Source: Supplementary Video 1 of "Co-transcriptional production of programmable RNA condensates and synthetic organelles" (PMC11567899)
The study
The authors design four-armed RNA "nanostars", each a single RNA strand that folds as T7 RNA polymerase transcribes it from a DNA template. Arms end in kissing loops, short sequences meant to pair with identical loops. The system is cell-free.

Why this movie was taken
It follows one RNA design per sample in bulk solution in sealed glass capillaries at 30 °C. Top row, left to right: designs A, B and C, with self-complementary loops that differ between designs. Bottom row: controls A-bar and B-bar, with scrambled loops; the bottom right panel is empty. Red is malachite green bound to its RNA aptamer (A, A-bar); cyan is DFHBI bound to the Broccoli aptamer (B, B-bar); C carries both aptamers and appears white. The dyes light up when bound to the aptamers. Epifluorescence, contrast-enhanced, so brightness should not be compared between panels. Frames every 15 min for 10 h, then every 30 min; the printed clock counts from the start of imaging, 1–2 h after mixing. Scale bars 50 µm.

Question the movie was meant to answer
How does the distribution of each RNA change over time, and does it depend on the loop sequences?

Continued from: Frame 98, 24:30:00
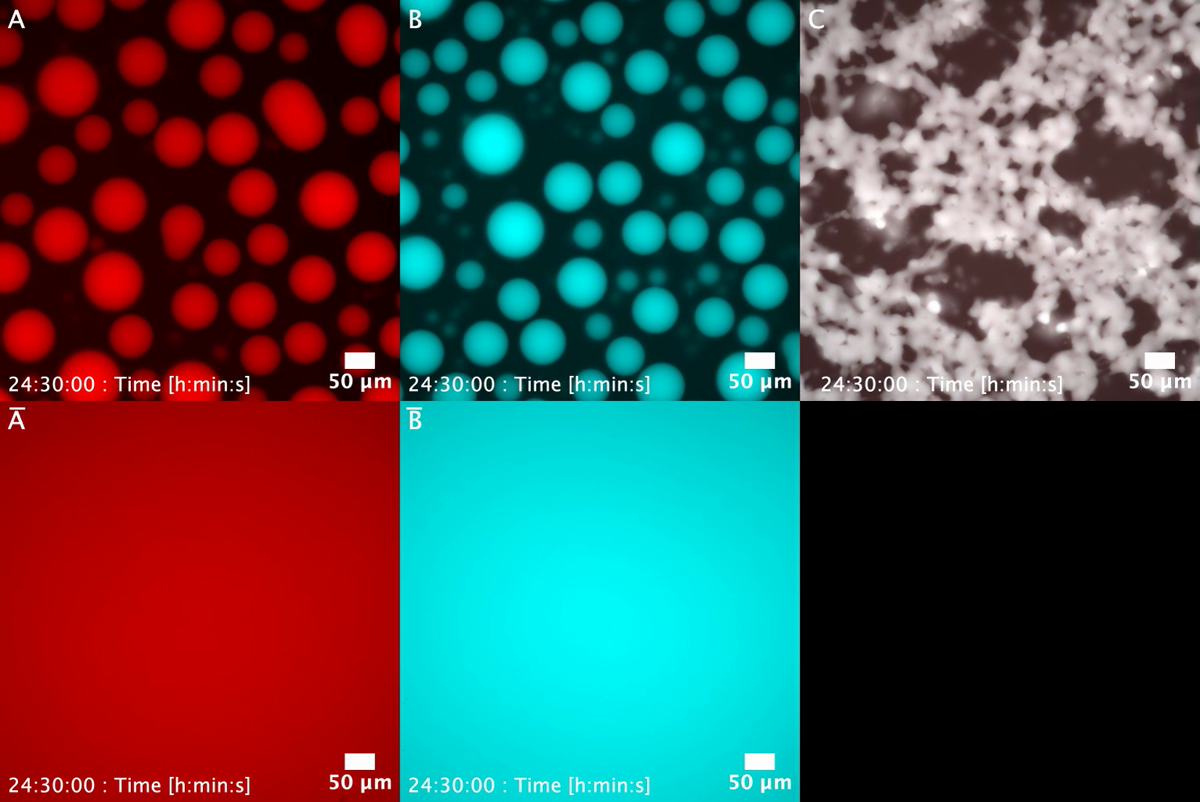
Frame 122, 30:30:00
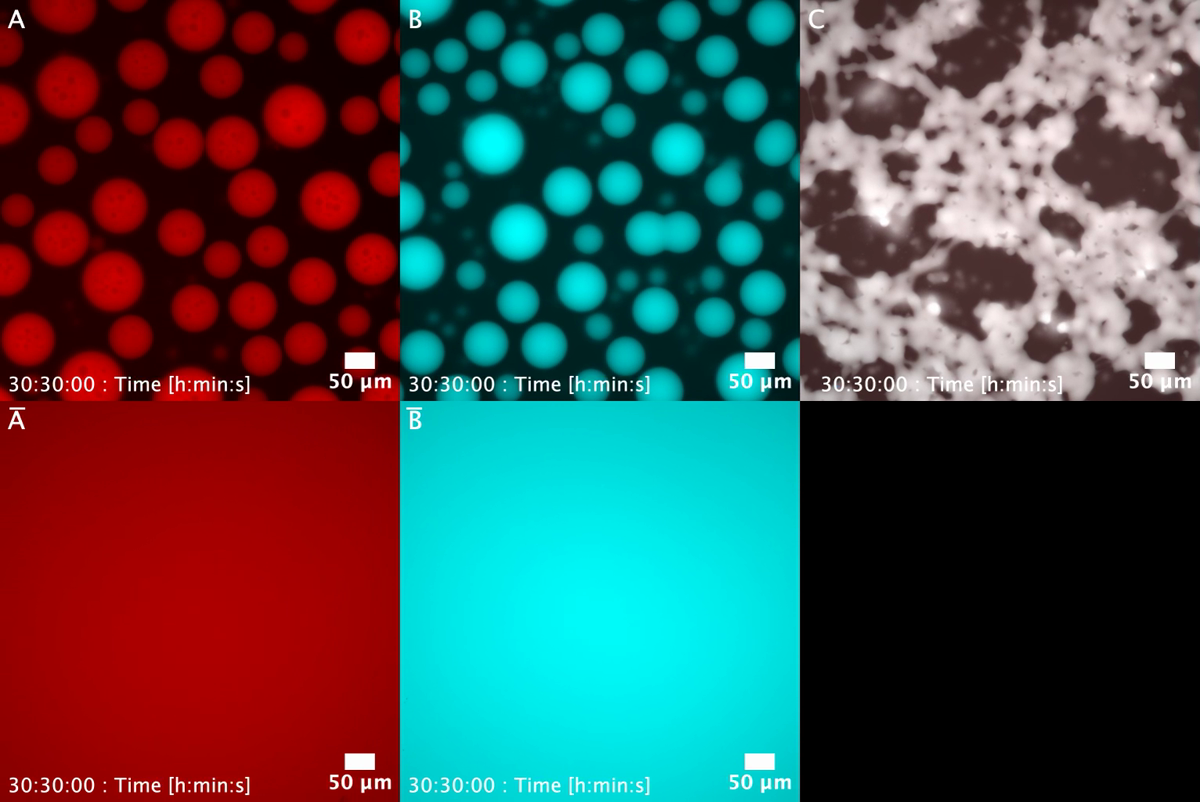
A's condensates still flow, but their interiors begin to change. The oval becomes a sphere nearly 110 µm across within roughly three hours, and the teardrop rounds up too. From about 26 hours, tiny dark, signal-poor spots appear inside A droplets, first in the largest. By the end nearly every droplet wider than 65 µm has them and smaller ones do not. Many had not recently fused, so trapping of solution during coalescence cannot easily explain them. They are probably RNA-poor vacuoles. Isolated A droplets also swell by about 2% in diameter, so the dense phase seems to gain solvent rather than lose it. Ageing or RNA damage that weakens the bond network would do this, and solvent would clear least easily from the largest droplets; that is a guess, and mineral precipitates excluding RNA remain possible. B shows neither spots nor swelling.

B is not finished coarsening, as its recent quiet suggested: two neighbours meet and form a two-lobed body, and another droplet becomes teardrop-shaped, apparently by taking up a smaller one. Loop exchange persists, while encounters set the pace.

C's strands thicken and smooth further around broader channels, with small dark pores or vacuoles now visible inside. A-bar dims further, B-bar stays flat, and both remain dispersed.

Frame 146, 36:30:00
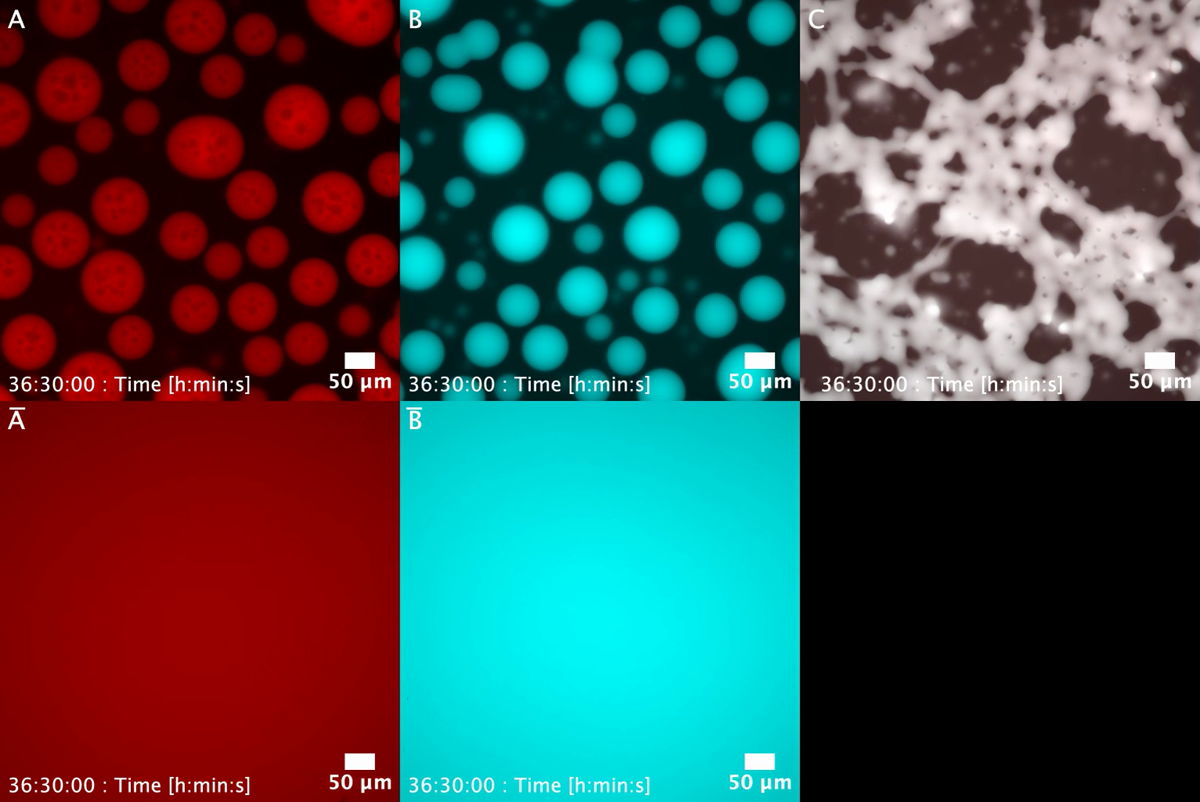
Design A's dense phase is now separating internally while it still flows. The specks in its droplets widen into clear RNA-poor pockets, even in droplets that have not fused, and isolated droplets swell by about another 2% in diameter. This favours growing vacuoles in a phase that takes up solvent over trapped solution or precipitates. RNA damage may be weakening the bond network; malachite green can inactivate RNA bound to its aptamer under intense laser light [PMC8062263], but whether this weaker illumination does so is a guess. In a related kissing-loop star, altered strands that perturb the interactions between stars produced lasting vacuoles [PMC13680278]. B still shows no pockets and no swelling.

Loop exchange persists in both. Two long-neighbouring A droplets finally join, pass through a peanut shape and form an oval about 135 µm long over roughly four hours. B becomes busier: its two-lobed body rounds to about 95 µm in four to five hours, small droplets are absorbed, and new pairs form.

C's strands smooth and fill small pores within the same large framework, as very slow flow would. A-bar dims further, B-bar stays flat, and neither condenses.

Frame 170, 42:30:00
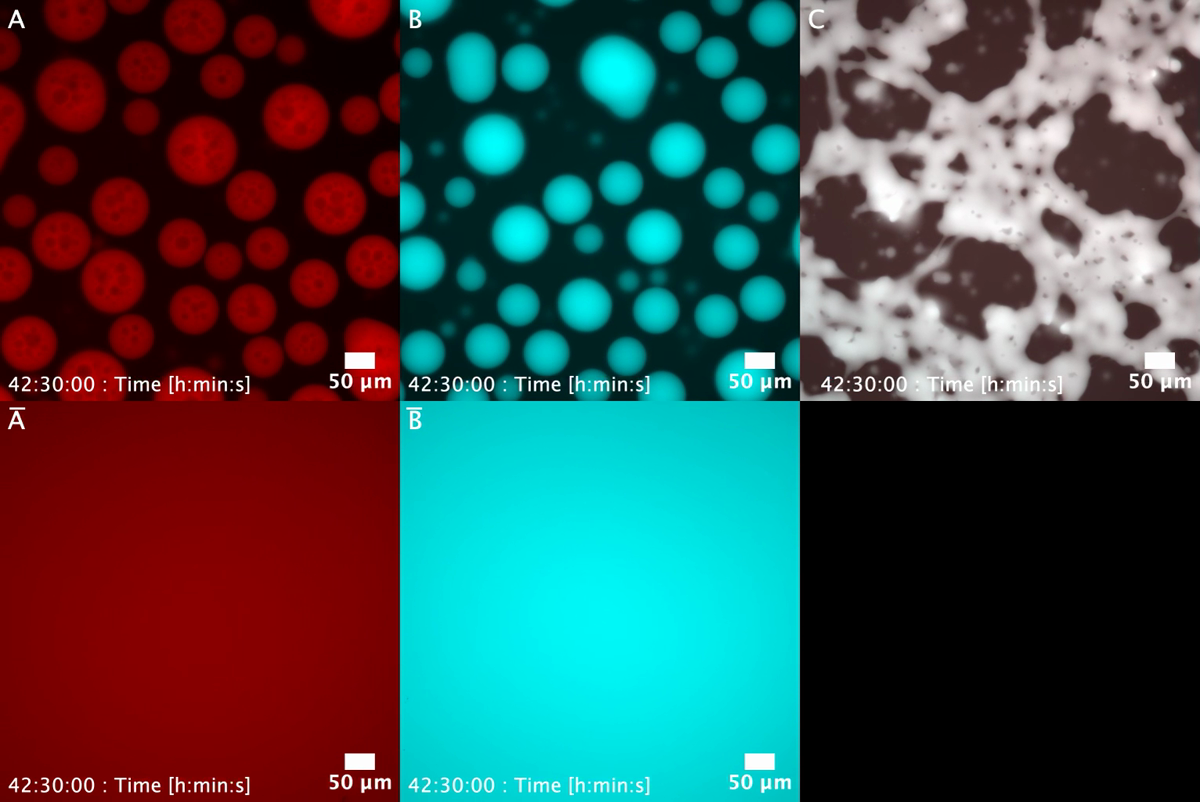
B's fusion now feeds on itself: each merger shifts and reshapes a body until it reaches its next neighbour. A two-lobed pair takes in an adjacent droplet, then a smaller one, so four become a single teardrop roughly 145 µm long within six hours. Nearby, three droplets become one capsule-shaped body. Another droplet absorbs a small partner and rounds up within about four hours of contact. Surface tension can therefore still drive flow, which requires kissing loops to keep exchanging partners. B remains free of clear pockets.

A also flows: its oval becomes a sphere about 120 µm across within about three hours, and a neighbouring droplet is absorbed. A's vacuoles now look rounder, larger and often fewer, as if RNA-poor pockets are themselves coalescing inside a fluid, while the swelling of isolated droplets slows.

C's strand edges and internal pores become smoother and rounder, while some bridges thin to threads within the same framework, supporting very slow flow. A-bar dims further, B-bar stays flat, and both remain dispersed.

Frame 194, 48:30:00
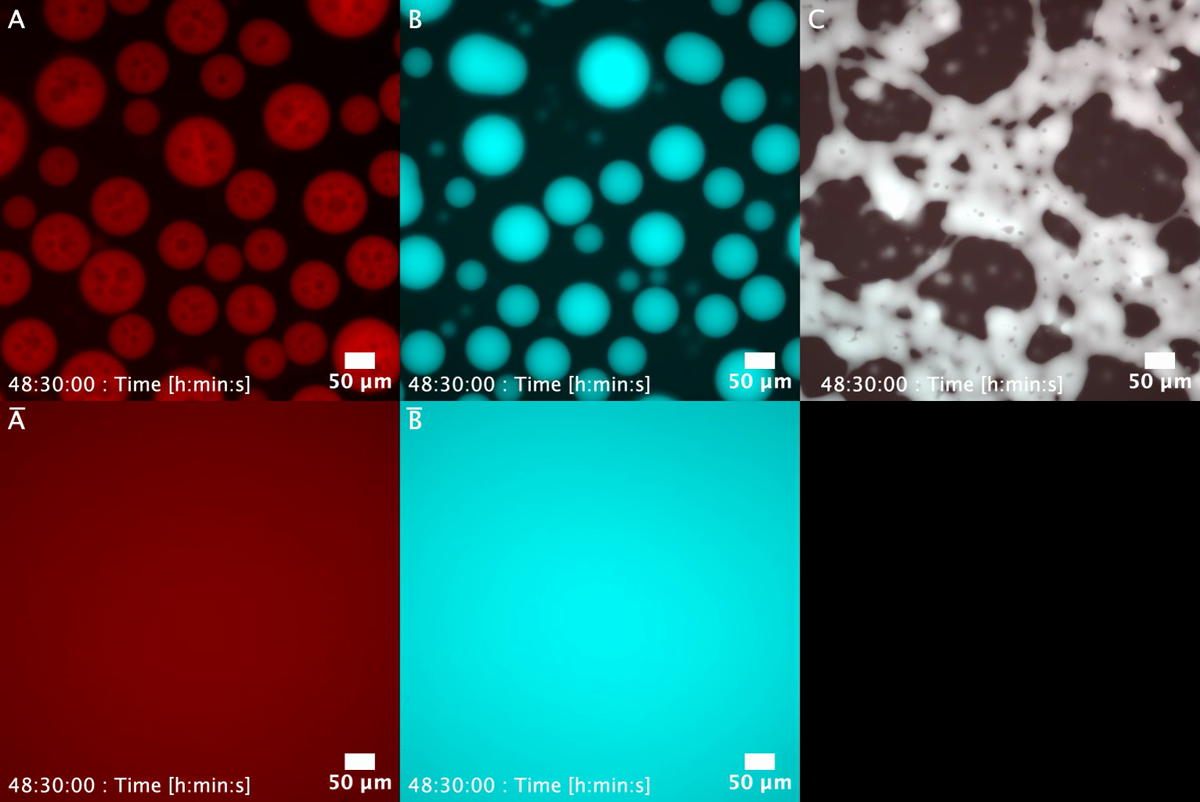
Two days in, relaxation after one merger is still setting up the next in B. Its capsule shortens and widens as surface tension rounds it, touches the droplet beside it about two hours later, and the pair becomes a smooth oval about 140 µm long within another three and a half to four. Rounding therefore brings settled droplets together even though they barely diffuse. The teardrop becomes a sphere roughly 125 µm across in three to four hours, and a separate smaller pair goes from contact to oval in about three. Such flow still requires kissing loops to exchange partners, so B shows no clear hardening.

A also stays fluid: two small neighbours fuse into an oval about 85 µm long. Its vacuoles persist and look slightly larger and sharper, whereas B still lacks them, so internal demixing has not blocked fusion.

C's edges and pores smooth only slightly within an almost unchanged framework, including thin bridges that have not snapped. A-bar dims a little more, B-bar stays flat, and neither condenses.

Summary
T7 polymerase makes RNA strands that fold into four-armed nanostars, and matching kissing loops hold them in a dense phase through reversible bonds. By 00:15, A and B had formed compact condensates and C thin branched clusters, while both scrambled controls stayed dispersed. Over the first hours, rising aptamer signal in the controls reported continuing synthesis, and A and B grew by uptake and fusion, reaching typical widths of about 31 and 22 µm by 02:45. Isolated droplets stopped growing at about 8–9 h in A and 9–10 h in B, so coarsening then came almost entirely from fusion. Peanut-shaped pairs became ovals and spheres over hours, up to about 120–125 µm across by 48:30. Rounding slowed in proportion to size and took about 2 h per 100 µm in both designs, showing that bonds still exchanged. A developed RNA-poor vacuoles from about 26 h and swelled slightly; B did neither. C kept a connected network whose strands thickened from about 7 µm at 01:00 to 47 µm at 48:30 while its large channels widened, like a very slowly flowing gel. Neither control ever visibly condensed.

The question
The movie answers the question clearly for A and B. Their RNA collects into droplets that become fewer and larger, whereas the scrambled controls stay dispersed from 00:15 to 48:30, even at 12:30 after strong accumulation of folded aptamer. Pairing loops are therefore needed for condensation under these conditions. The dependence of form on loop sequence is only partly answered. C makes a branched network at 02:45 that remains connected at 48:30, unlike the rounded A and B, but it also carries two aptamers and has no scrambled control here. Each design appears in one field, brightness cannot be compared between panels, and condensation began before imaging.

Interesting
1. A's droplets hollow out from about 26 h, the largest first, and isolated ones swell by about 6% in diameter between 24:30 and 48:30 while B's stay constant. The dense phase therefore seems to take up solvent, as if its bonds were weakening. In the authors' heating movie, each design turns foamy just before it dissolves, A at the lowest temperature. In a related RNA star, altered strands that perturb the interactions between stars also made vacuoles, whereas unaltered malachite-green droplets had none after 13 days [PMC13680278]. The pockets and swelling are clear, but the cause is a guess: light damage through malachite green, other RNA breakage or changing salt. Swapping aptamers between A and B, keeping samples dark, and running aged RNA on gels would test it.

2. C behaves like a gel over hours but smooths over days. Stronger, longer-lived bonds would allow only very slow flow; the heating movie fits this, since C persists to about 50 °C after A and B have dissolved by about 44 and 46 °C. RNA breakage could also loosen the network. I am fairly confident of the smoothing, less of its cause. Photobleaching recovery at different ages and temperatures, RNA integrity gels and a one-aptamer version of C would help.

3. Droplets persist for many hours beside far larger ones, suggesting little RNA escapes into solution. In B, isolated droplets about 45 µm and wider keep their diameter from 18:30 to 48:30. A few dim ones under 30 µm in A and B appear to shrink, so very slow ripening of the smallest is possible; they are too faint for me to be sure. Stopping transcription, then tracking droplet volumes and measuring RNA in the surrounding solution, would test this.

